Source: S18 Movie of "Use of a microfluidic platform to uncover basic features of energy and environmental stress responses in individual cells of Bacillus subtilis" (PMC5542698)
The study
The authors grow Bacillus subtilis in narrow side channels of a microfluidic device under constant medium flow, add a stressor, and follow single-cell lineages for many generations to study activation of the general stress sigma factor, sigma B.

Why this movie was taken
It follows a strain (MTC1761) that makes RsbRA as its only RsbR stressosome protein; rsbRB, rsbRC, rsbRD and the blue-light sensor ytvA are deleted, and the cells are immotile (hag A233V). Five channels are shown side by side, with mother cells toward the bottom and the feeding/waste channel toward the top. Greyscale is the GFP channel, showing mNeonGreen made from the sigma B-responsive rsbV promoter (brighter means more reporter). Cells start in stressor-free Lennox broth at about 37 °C; the "+4% ethanol" label appears when ethanol is introduced, and ethanol then stays in the flow. Images are 10 min apart; the printed clock (hours:minutes) runs from 00:00 to 25:40. No scale bar.

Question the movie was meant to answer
Does reporter brightness in these cells change after 4% ethanol is added and, if so, when, by how much, for how long, and how alike are the cells?

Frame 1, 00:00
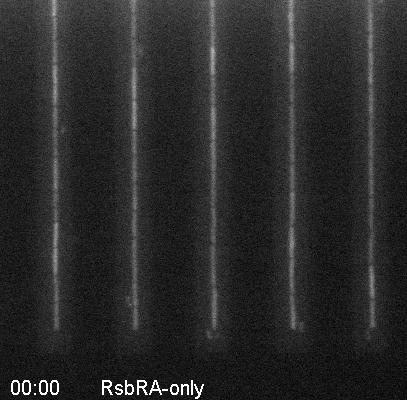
These Bacillus subtilis cells sit in single file, with a mother cell at the closed end of each channel and its descendants pushed by growth and division toward the flowing medium. From other work, unstressed cells keep sigma B bound to its anti-sigma factor RsbW. The stressosome, a large complex of RsbR-family proteins and RsbS, holds the kinase RsbT. Environmental stress makes RsbT phosphorylate the complex and leave it; RsbT then activates the phosphatase RsbU, which dephosphorylates RsbV, and RsbV draws RsbW off sigma B. Here every stressosome must be built with RsbRA alone, so the ethanol step will test what response that one paralog supports: its onset, size, duration and uniformity. Because sigma B drives the rsbV promoter, mNeonGreen reports its activity, although a stable protein lags behind promoter activity and fades mainly as growth dilutes it.

The cells are now in the unstressed state, with no ethanol label and only weak reporter signal in all five lineages. Some stretches, probably single cells or short chains of sisters, are modestly brighter than their neighbours, which suggests small differences in basal expression. No cell stands out as strongly induced. Part of this faint signal may be autofluorescence, so it sets the baseline rather than proving sigma B activity.

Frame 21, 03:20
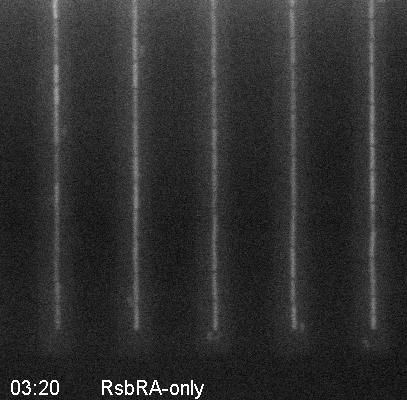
The five lineages stay in the unstressed state through 3 h 20 min without ethanol, and none switches on a sustained sigma B response. Most cells keep the same weak reporter signal as at the start, so with only RsbRA-built stressosomes, RsbW probably still holds nearly all sigma B inactive. Growth is fast: cells move about 35% farther from the closed ends every ten minutes, a doubling time near 23 min in Lennox broth.

Short stretches of cells are modestly brighter at times and ride outward at that rate, such as one in the second lineage from 00:20 to 01:10 and one in the fourth from 02:00 to 02:30. Each lengthens, as expected if a bright cell passes mNeonGreen to its daughters, and then reaches the flow, so its loss does not mean that its promoter switched off. Small, brief sigma B fluctuations could produce such patches, as could uneven basal expression or partitioning at division. The ethanol response must rise clearly above this variation.

The fifth mother bends sideways at the closed end from about 00:50 to 02:30 and is straight or replaced by 02:40, and a gap about a cell long appears briefly in that lineage at 00:40. Bending and separation therefore occur in unstressed cells too.

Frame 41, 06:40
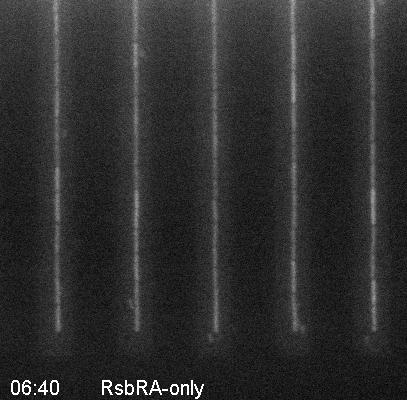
The five lineages are still growing without ethanol, doubling about every 24 min, and after 6 h 40 min none has a sustained sigma B response. What they do show is sporadic reporter heterogeneity. A bright cell or sister group in the second lineage travels outward from 04:00, stands out sharply well toward the flow end at 04:30 and reaches it at 04:40; another stands out near the flow end of the first lineage at 06:10. Growth pushes such cells out within ten or twenty minutes, so their disappearance says nothing about whether the promoter switched off.

In the second lineage, a brighter stretch near the closed end at 05:00 is probably the one lying farther toward the flow at 05:30, as expected if descendants inherit mNeonGreen while they grow and divide. The patches are not synchronized between channels, which argues against a shared change in medium or illumination and favours cell-by-cell fluctuation in expression. Brief, weak sigma B activity is possible, but bright cells of this kind also appear in unstressed cells lacking RsbU in a companion recording, so they need not come from RsbT release. RsbRA-only stressosomes therefore appear to keep the pathway mostly off.

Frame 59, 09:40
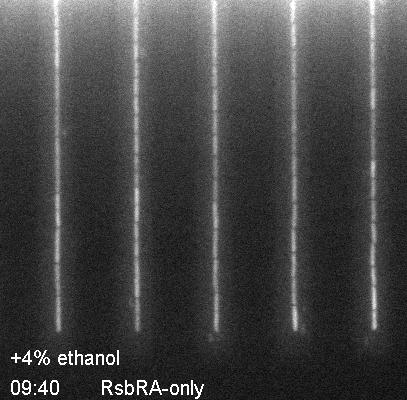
The cells have begun a sigma B response to ethanol, and it arises in all five lineages together. The label appears at 09:00, but the cells keep doubling about every 25 min through 09:30. Between 09:30 and 09:40 all five lineages slow abruptly to a doubling time near 60 min, so ethanol probably reaches them at an effective dose only then. In the same ten minutes nearly every cell, including the mother cells, rises to carry more mNeonGreen. RsbRA-only stressosomes can therefore probably sense ethanol and release RsbT, freeing sigma B through RsbU and RsbV. The reporter follows the growth slowdown within one frame, which leaves little time for synthesis and maturation, so slower dilution may account for part of this first rise.

A small shared rise comes earlier: all lineages brighten somewhat at 08:40–09:10, starting before the label, and most of it has gone by 09:30. Sharper focus or handling of the medium could contribute, so it should not be counted as the ethanol response. The rise at 09:40 is modest and fairly uniform, unlike isolated patches such as those in the fourth lineage at 08:40. Glow from the flow channel inflates the signal near the open ends, but the closed ends brighten too. Whether this is a pulse or a sustained response is still open.

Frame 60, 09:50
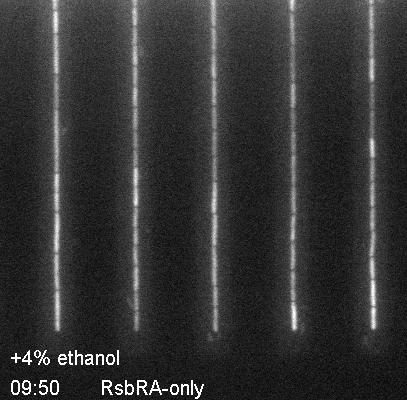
The sigma B response keeps building while the cells grow slowly. Bright sister groups inherited from 09:40 can be followed toward the flow: their distance from the closed end increases by roughly 12–13% in ten minutes in all five lineages, a doubling time near 60 min, against about 24 min before ethanol. Slower growth retains reporter longer, so basal synthesis alone would raise mNeonGreen by roughly 30% over the twenty minutes since growth slowed. Display brightness has instead risen by about a third to nearly double, depending on lineage. New synthesis has probably increased as well, consistent with RsbRA-only stressosomes releasing RsbT, although maturation of reporter made earlier could contribute.

The gain is less even than before. The mother cell brightens clearly in the first, fourth and fifth lineages but little in the second and third, perhaps through differences in timing or strength of activation. Glow from the flow channel has fallen, so it cannot account for the increase.

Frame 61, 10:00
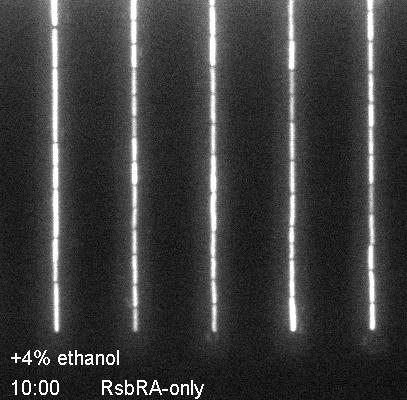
The sigma B response has entered its steepest phase so far: within ten minutes nearly every cell in all five lineages gains much more mNeonGreen, while the space between channels stays dark, which argues against a change in exposure. The mother cells of the second and third lineages, which lagged at 09:50, now brighten too but remain dimmer than the other three. The cells therefore share the response but differ in its strength or timing; many are now near display saturation, which hides differences among the brightest.

Bright sister groups keep their rank as growth carries them outward. Their distance from the closed end rises about 17–19%, implying a doubling time near 40–45 min, so growth has not stalled and synthesis far exceeds dilution. RsbRA-only stressosomes probably released RsbT strongly. In other work, sigma B also drives its own operon, which could amplify this surge. Reporter maturation lag means promoter activity may already have peaked.

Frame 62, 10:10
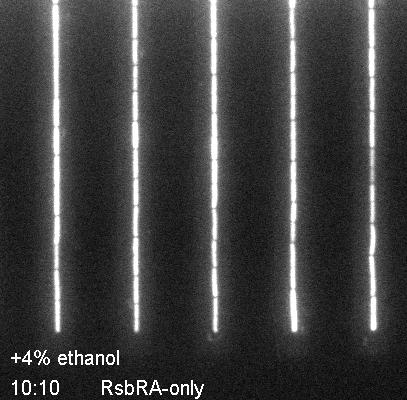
The sigma B response is still climbing about an hour after ethanol arrived, and the lineages are becoming more alike as lagging cells catch up. Most cells now reach display saturation, but a stronger halo around the chains suggests mNeonGreen is still accumulating. The second and third mother cells brighten yet stay below the fourth and fifth, and a dim cell midway along the fifth lineage remains dim as it moves outward, so response strength or timing still differs between cells.

Matching cell boundaries move about 22–26% farther from the closed ends, implying doubling in roughly 30–35 min, faster than my previous estimates; a septum also appears midway along the first mother cell. Growth is probably recovering from an early ethanol slowdown, though these are short-interval estimates. Because stronger dilution has not dimmed the cells, recent sigma B-driven transcription must have been substantial. Promoter activity could already be falling, masked by continued translation and reporter maturation.

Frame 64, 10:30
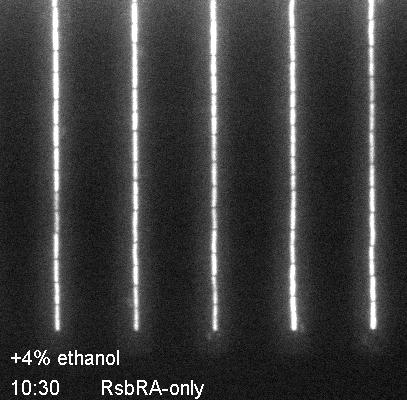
The sigma B response has passed its peak near 10:10, and growth is starting to dilute mNeonGreen faster than the cells replace it. The halo around the chains already weakens by 10:20 in every lineage but the fifth, and many cells outside the closed ends of the fourth and fifth lineages drop out of display saturation by 10:30. The background beside the chains, including near the open ends, stays essentially steady, which argues against reduced exposure.

Traceable boundaries in the first, fourth and fifth lineages lie roughly 55–60% farther from the closed ends after 20 min, so the roughly 30 min doubling persists. The fourth and fifth mother cells each appear to have divided, and their daughters remain bright. At that rate, stopping synthesis would cost about a third of the reporter per cell volume, so the fall need not involve degradation. RsbT is probably being recaptured by RsbRA-only stressosomes while ethanol remains, which favours a pulse; saturation prevents judging how completely transcription has fallen. Dimmer sister groups in the first and fifth lineages stay dim as they move outward, so differences in response are inherited over this interval.

A short gap opens near the flow end of the third lineage at 10:20 and is gone by 10:30, probably as sisters separated.

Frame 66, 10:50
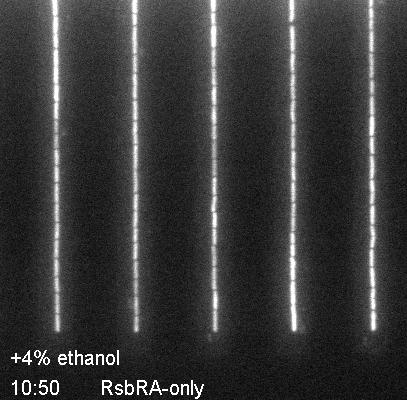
The sigma B response is now in decline while ethanol is still present, which strengthens the case for a pulse. In every lineage most mid-channel cells lose mNeonGreen, and the halos around the chains weaken; the first and second lineages, including their mother cells, dim most clearly.

The edge of the dim sister group in the first lineage moves about 50% farther from the closed end in 20 min, so doubling stays near 30–35 min. That growth would remove about a third of the reporter concentration without new synthesis. The excess over the unstressed signal, judged from the unsaturated halos, falls by only some 13–30%, so dilution is enough to explain the loss and synthesis has probably dropped without stopping. RsbRA-only stressosomes have probably recaptured much of the RsbT, letting RsbW bind sigma B again, although saturation at 10:30 hides the exact loss in the brightest cells.

The decline is uneven: cells near the closed end of the fourth lineage remain very bright. They either accumulated more mNeonGreen or kept sigma B active longer; their continued dimming or persistence should help tell which. A dim cell in the third lineage also stays dim while moving outward.

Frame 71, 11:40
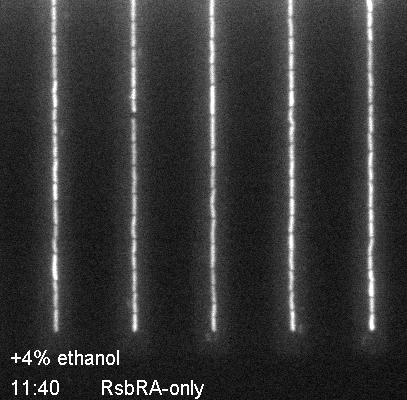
The sigma B response is settling at a lower, uneven level above the unstressed state rather than shutting off. Bright sister groups in the fourth lineage, and later one in the first, move about 20–22% farther from the closed end every ten minutes, so the cells still double in roughly 35 min. Fifty minutes of dilution alone should leave about a third of the 10:50 mNeonGreen, yet most cells remain similarly bright, so they must still be making reporter. RsbRA-only stressosomes therefore probably keep some RsbT free while ethanol stays.

The fourth mother cell and its near descendants have lost their excess, consistent with dilution of a larger initial burst. By contrast, a cell or sister pair near the closed end of the first lineage brightens from about 11:20, and the fifth stays bright there. Renewed, unsynchronized sigma B activity could explain this, with uneven dilution a weaker alternative.

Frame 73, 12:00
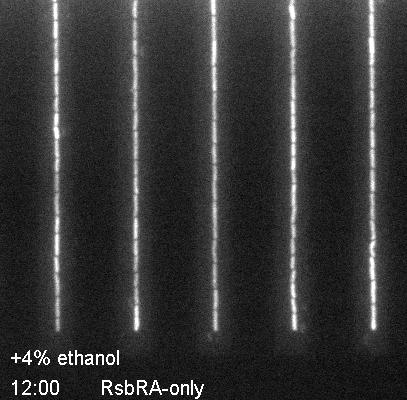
The sigma B response now looks like a low, continuing ethanol response with individual cells firing on top of it. The second mother cell supports this most clearly: it brightens between 11:40 and 11:50 and stays bright at 12:00 while its neighbours change little. Because it is held at the closed end, a brighter cell cannot simply have moved into its place, and dilution cannot raise its mNeonGreen, so it probably had a fresh burst of synthesis. RsbRA-only stressosomes may release RsbT intermittently, though noise further down the pathway could do the same.

The bright sister group near the closed end of the first lineage moves about 20% farther out each ten minutes, so doubling remains near 35 min. It loses some of its excess on the way, as expected if a brief burst is being diluted. The corresponding group in the fifth lineage stays bright, suggesting longer synthesis. Much of the third lineage is dimmer, yet most cells remain well above their unstressed level, so basal synthesis under ethanol continues.

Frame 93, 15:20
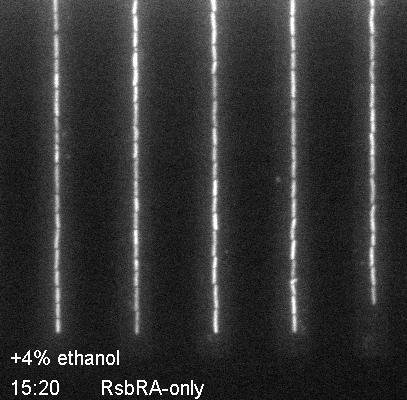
The sigma B response has become a long-lasting ethanol state, still above the unstressed level about six hours after the stressor arrived. Growth slows gradually over this interval, from a doubling time near 36 min to about 43 min, and still dilutes old mNeonGreen more than thirtyfold, so almost all the present reporter must be newly made. Slower growth also retains reporter longer: compared with the 24 min doubling before ethanol, it could raise a constant basal output by about 1.7-fold on its own. The plateau looks somewhat higher than that, so RsbRA-only stressosomes probably keep releasing some RsbT, and the early surge was a peak above a lower sustained response.

That state fluctuates within each cell. The third mother cell is dim at 12:30 but bright by 13:10; the second stays bright through 13:40, then becomes one of the dimmer mothers by 15:20, while the first gains reporter. Because these mothers change rank, their differences look like transient activity bursts rather than fixed high or low responders.

A gap opens near the second closed end at 13:10 and has closed by 13:20. The cell at the fifth closed end bends sideways from about 13:40 to 14:40, the end is straight again at 14:50, and at 15:20 it is empty. The chain probably slid outward or its mother lysed, so this mother's continuity is now uncertain.

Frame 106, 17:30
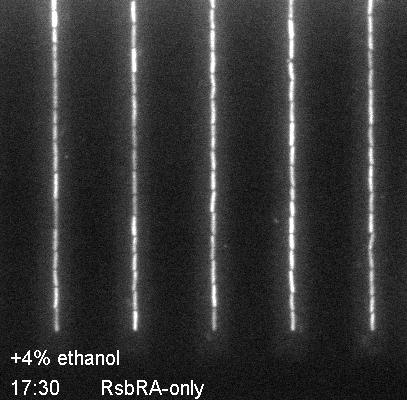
The sigma B response persists more than eight hours after ethanol arrived. A kinked cell junction in the fourth lineage moves about 40% farther from the closed end every 20 min between 15:20 and 16:20, implying a doubling time near 40 min. At that rate old mNeonGreen would be diluted eight- to ninefold by 17:30, so the cells must keep making it.

Individual cells still fluctuate. The second mother goes from dim to bright by 16:50, while the third changes from bright to dim. These opposite changes under shared medium favour transient activity within cells, probably variable RsbT release or downstream noise. Bright cells near the fourth closed end give way to a long bright run, as expected from inherited reporter plus continued synthesis.

The fifth closed end is reoccupied within ten minutes, by 15:30, probably as growth pushes the chain inward, but whether the original mother survives is unclear.

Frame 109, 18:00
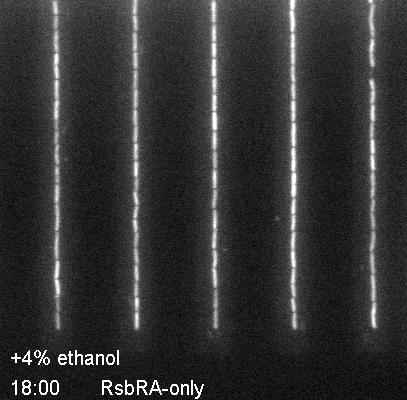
The ethanol-induced sigma B state holds, while individual bursts within it are passed on and diluted. The edges of bright sister groups in the first and second lineages move about 60–65% farther from the closed ends in 30 min, at roughly 17% per ten minutes, so the cells double in about 40–45 min. These groups lose much of their excess mNeonGreen on the way, as expected after a burst ends, but most cells hold a similar level, so lower-rate synthesis continues.

Dim states are inherited too: the short dim runs at the first and third closed ends lengthen as those mother cells grow and divide, while the fifth mother brightens under the same medium. This again favours activity varying within cells, probably through RsbT release or downstream noise.

A gap about a cell long opens near the flow end of the fifth lineage by 18:00, where the chain had bent just before. The chain probably separated between sisters, though lysis or a cell without reporter is possible.

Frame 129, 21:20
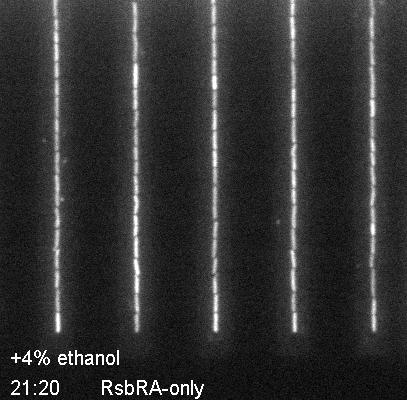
The sigma B state persists more than twelve hours after ethanol arrived, with most cells still well above their unstressed level. At a 40–45 min doubling time, growth since 18:00 would have diluted old mNeonGreen roughly twenty- to thirty-fold, so the cells must still be making it.

Individual mothers now show repeated bursts. The second is bright at 18:00, dim by 19:10, bright again by 20:10 and dim at 21:20. The third turns from dim to bright by 18:30; its bright run about doubles in length by 19:10, pushing older dim relatives outward, as expected from growth and inheritance. Because neighbours fire at different times in shared medium, variable RsbT release remains a good explanation, with downstream noise possible. Two episodes do not establish a regular oscillation.

The flow end of the first lineage is briefly empty at 19:40 and refilled by 19:50, probably because outer cells washed away and growth replaced them.

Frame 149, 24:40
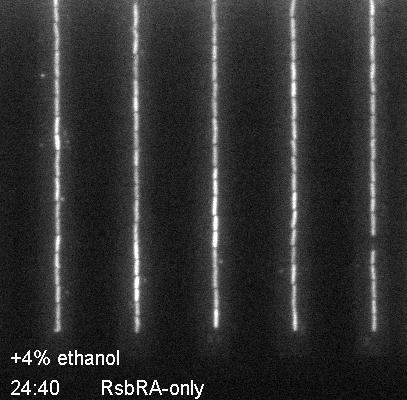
The ethanol-induced sigma B state is still running more than 15 hours after the stressor arrived, with no visible shutdown. At a 40–45 min doubling time, growth since 21:20 would have diluted old mNeonGreen more than twentyfold, so the signal again reflects ongoing synthesis.

Individual cells still move between low and high activity. The second lineage pushes its bright relatives toward the flow and stays comparatively dim near the closed end through 23:30, yet by 24:10–24:40 a bright group arises there from those dim cells. A dim inherited state is therefore reversible. A bright group near the third closed end at 23:30 moves about 75% farther out by 24:10, and cells behind it are bright by 24:40, as if activity recurred or was prolonged. The first mother instead dims. Variable RsbT release or downstream noise could explain this asynchrony.

Two chains break. The third splits within its bright group at 24:20 and has rejoined by 24:30, with bright cells on both sides, so sisters probably just separated. In the fifth, a bright, kinked cell that moved outward from 24:00 to 24:30 is no longer seen at 24:40, and a gap nearly a cell long lies where it had been. That cell probably lysed, although one brightness reading cannot exclude separation.

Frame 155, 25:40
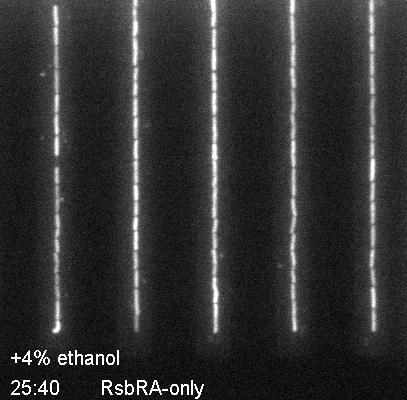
The sigma B state holds to the end of the recording, more than 16 hours after ethanol arrived. Together, the lineages show a strong early surge, then a lower sustained response in which individual cells fluctuate. Over this hour the lower edge of the second lineage's bright group moves about 2.6-fold farther from the closed end, so cells still double in 40–45 min and ongoing synthesis must replace diluted mNeonGreen. That group becomes a long, moderately bright run while its mother fades by 25:40, as expected when a burst ends and its product is inherited. The fifth lineage's closed-end cells brighten instead. RsbRA-only stressosomes thus probably release RsbT persistently but variably, with downstream noise still possible.

The first mother is bent from about 24:50 and brightens late, by 25:40, from renewed activity or overlap within the bent cell. A gap opens in its lineage at 25:20 and travels outward with the growing chain, as expected when sisters separate. The fifth's gap narrows and closes by 25:00 as cells on its flow side slip back, which fits the space left by a lost cell, though separation between sisters remains possible.

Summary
Bacillus subtilis cells normally hold sigma B inactive on RsbW. Stress makes the stressosome release RsbT, which acts through RsbU and RsbV to free sigma B. Here RsbRA is the only RsbR-family paralog in the stressosome, and mNeonGreen from the rsbV promoter reports sigma B activity. Without ethanol the cells stay dim, apart from brief bright patches carried outward by growth (04:30, 06:10), and double every 23–25 min. The ethanol label appears at 09:00, but growth slows abruptly only between 09:30 and 09:40, when nearly every cell also brightens. The surge peaks near 10:10; by 10:50 most cells have dimmed, largely through dilution with reduced synthesis. From about 11:00–11:40 they settle above the unstressed level and stay there to 25:40. They keep doubling in roughly 35–45 min, so the late signal must be newly made. Slower growth retains reporter and raises part of this level, but RsbRA-only stressosomes probably also keep releasing some RsbT. Individual cells fluctuate on top of this state, and descendants inherit the reporter as they are pushed outward.

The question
Yes, reporter brightness changes, and the movie answers clearly on timing and persistence but only partly on size. Cells are brighter by 09:40–09:50, peak near 10:10, decline by 10:50, and remain raised at 17:30 and 25:40, more than 16 hours after ethanol arrived. In display units the cells rise at least threefold at the peak, where most saturate, and stay a little over twofold later; true fold change cannot be measured, because the display is uncalibrated and the baseline may include autofluorescence. All five lineages respond together, with some mothers lagging at 09:50 (second and third). Later, cells share a raised level but differ and change rank. Companion movies help: wild-type cells in 4% ethanol show much the same surge, fall and raised plateau, RsbRC-only cells stay near saturation for hours, and rsbU-deleted cells in 2% ethanol rise only slightly. The surge thus probably needs RsbU, and its sharp fall fits RsbRA. Other work also describes synchronous, transient wild-type-like responses in RsbRA-only cells (PMC9765535).

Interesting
1. Mothers switch between bright and dim under constant ethanol: the second is bright at 18:00, dim at 19:10, bright at 20:10 and dim at 21:20. RsbT release, or noise downstream of it, may come in bursts; in a model, the core circuit can pulse with constant phosphatase, and strong input gives one pulse followed by a raised steady state (PMC10431680). I am fairly sure of the fluctuation, not its source. Unsaturated promoter-activity traces, plus a reporter independent of sigma B, could separate pathway bursts from general expression noise.

2. Growth tracks the response: doubling lengthens from 23–25 min to about 60 min at 09:30–09:50, recovers only to 30–35 min by 10:10–10:50, then drifts to 40–45 min. The partial recovery coincides with the surge. Confidence in the rates is good; a causal link is a guess. Length measurements in wild-type and sigB-null cells would show whether sigma B contributes.

3. Bends and gaps appear within chains in ethanol (10:20, 13:10, 13:40, 18:00, 24:20, 24:40, 25:20), and one bright cell probably lysed at 24:40. They are not specific to ethanol, since the fifth mother bent and a gap opened before it (00:40–02:30). Ethanol may make them more frequent, but confidence is low, because dim early cells hide gaps. Membrane and viability dyes, with an untreated channel, would test it.

